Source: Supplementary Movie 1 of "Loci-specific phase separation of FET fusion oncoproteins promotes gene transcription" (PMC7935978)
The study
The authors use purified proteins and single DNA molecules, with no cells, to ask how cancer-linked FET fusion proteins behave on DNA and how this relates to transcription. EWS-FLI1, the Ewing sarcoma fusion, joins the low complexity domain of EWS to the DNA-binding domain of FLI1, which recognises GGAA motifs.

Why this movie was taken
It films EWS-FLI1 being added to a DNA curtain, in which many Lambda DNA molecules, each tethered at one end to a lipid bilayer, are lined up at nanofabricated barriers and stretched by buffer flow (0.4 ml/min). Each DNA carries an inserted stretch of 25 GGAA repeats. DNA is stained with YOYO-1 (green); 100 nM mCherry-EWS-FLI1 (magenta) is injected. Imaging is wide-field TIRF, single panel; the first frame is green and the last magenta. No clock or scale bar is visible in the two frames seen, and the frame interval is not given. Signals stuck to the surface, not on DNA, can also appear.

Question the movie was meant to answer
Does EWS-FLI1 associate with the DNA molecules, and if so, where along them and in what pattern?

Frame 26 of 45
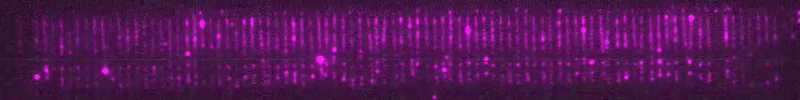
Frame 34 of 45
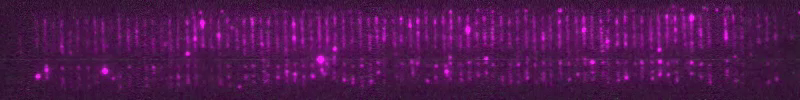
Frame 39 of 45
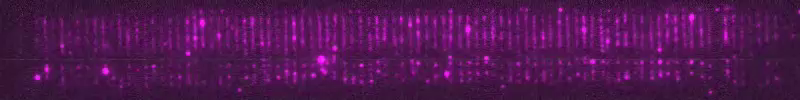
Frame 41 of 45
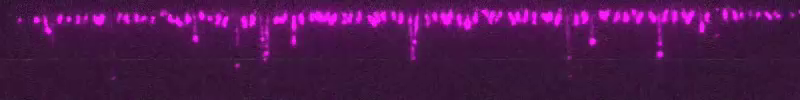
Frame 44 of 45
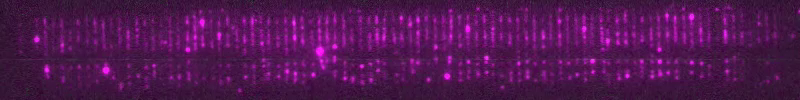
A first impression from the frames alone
After the coil-and-restretch cycle, several bright clusters return nearer the tether while ordinary spots return to their old positions. Seen: the recoil at frame 41 works as a natural test. Most spots, including some bright ones, return at frame 44 in the same place. The left-edge cluster returns about half a DNA length nearer the tether. The very large one left of centre returns roughly a tenth nearer, and one in the depleted stretch shifts by several percent in the same direction. The fainter signal just downstream of the very large cluster seems to shift with it, as if DNA upstream of it had been taken up. Inference: random sliding while coiled should move clusters both ways, whereas trapping a loop on the tether side only brings them closer. Large EWS-FLI1 clusters may therefore capture distant DNA when the coil brings it near and hold it against drag, while small bound groups do not. That would be a size threshold for bridging and a minimal model of enhancer-promoter looping. Snagging on the surface and the small number of events are the main cautions.

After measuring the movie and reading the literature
Coiled DNA sometimes returns shortened, holding its cancer protein
When flow was paused and restarted once, 4 of about 66 DNA molecules not caught on the surface came back with protein clusters closer to the tether, as if the Ewing sarcoma protein had joined two distant parts of one DNA, though no loop was seen directly and surface sticking is not fully excluded.

The decisive tests are missing: no recoil with dyed DNA, no recoil with the FLI1 DNA-binding domain alone, and only one clean cycle. What follows is four molecules of about 66 that were not held on the surface.

In this movie flow is interrupted, free DNA coils back to its tether, and flow restarts. The first reader saw bright EWS-FLI1 clusters come back closer to the tether. That is true. The left-edge cluster, at y 76-78 from frame 24 to 39, reappears at 39 with its signal conserved; the very large one moves from 59 to 51 and one at x=187 from 53 to 49. Drift is under 0.3 px. 62 of 70 downstream spots returned within 2 px, and pairs without a recoil gave no large shift.

I add a molecule the reader missed. At x=436 two ordinary spots moved together from 65 and 76 to 47 and 59, keeping their spacing, while the spot nearest the tether stayed. At x=320 the downstream signal moved the same 8 px as the cluster; at x=187 downstream spots moved 2-3 px for a cluster move of 4. That is what taking up DNA at one point looks like, and one sliding cluster would not do it. At x=37 and x=436 the cluster lands on or near an already bound weaker spot. My inference is that two bound places met while slack and stayed joined. No loop was seen, and a search for its faint signal was uninformative.

Several results go against the claim. Among all spots that moved over 2 px, 24 went toward the tether and 28 away. Column profiles matched less well after the recoil (39 of 66, from 61-62), and about six columns cannot be called. At x=37 no spot lies beyond the cluster. Up to 22 of 88 columns stick during flow-off, so a new snag remains the main rival, although the four had fully retracted.

The size threshold fails: x=436 is of average brightness, equally bright x=105 did not move, and x=447 crept the other way.

The paper plots shrinkage, with outliers near 47% at 100 nM, and reports joining between neighbouring DNAs for FUS-Gal4, which Movie 3 shows surviving recoils. I found no loops within one DNA in what I read. Bridging of one DNA by cohesin clusters is the nearest known result. This is a modest new case of a known behaviour.

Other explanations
1. Snagging on the surface at a new place after re-extension (about 22%). For: up to 22 of 88 columns stay partly extended in flow-off. Against: the four were fully retracted in frames 41-43; x unchanged; at 436 downstream spacing stays at full stretch and the upstream spot stays. Not excluded for x=37.
2. Joining to a neighbouring DNA in trans (about 10%), as in Movie 3. For: x=320 is wide with a slanted tail to x=324. Against: x=37 and 436 show no sideways pull.
3. Cluster sliding or rebinding while coiled (about 5%). Against: downstream spots shift too (3 of 4). Possible for x=37.
4. General protein compaction: present as a creep of about -1 px from frame 21 to 39, too small and gradual for jumps of 4-38 px.
5. Splice, drift, rescaling: excluded.
6. DNA break: would lose the cluster; its signal is conserved.

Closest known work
Nearest opened: PMC7875533 (cohesin bridging-induced condensation): protein bridges distant points on one lambda DNA and forms clusters. Same: cis bridging on single DNA. Different: cohesin, doubly tethered DNA, no recoil test. What is left as new is only the protein, EWS-FLI1, and the recoil as a test.
PMC7935978 (source, opened by keyword): same data; shrinkage and FUS-Gal4 trans fusion, no cis events.
PMC10195810 (same group's protocol, opened): reuses these data; passages read show no looping.
Abstract or listing only: PMC10718307 (EWS-FLI1 looping hubs in cells), PMC8357241 (PARP1 loop stabilization), PMC6881171 (cohesin bridges, some reversible), PMC8458463 (KLF4-DNA condensation). My searches found no purified EWS-FLI1 cis-bridging measurement; the search was limited.

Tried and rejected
Nearest-spot pairing mispaired x=320 and missed long jumps, so columns were read singly. Correlation limited to 10 px aliased on regular spot spacing (x=261 and 684 also appear in control pairs) and missed x=436. The error-based fit gave false hits at 450 and 526 (neighbour bleed, spot loss), rejected by eye, and did not list x=187, which rests on spot positions. Excess diffuse mCherry beyond the moved left cluster, a direct sign of a loop: no clear change. First recoil not scored for all molecules because of high background in frames 16-18. Size threshold and general tether-ward bias rejected.

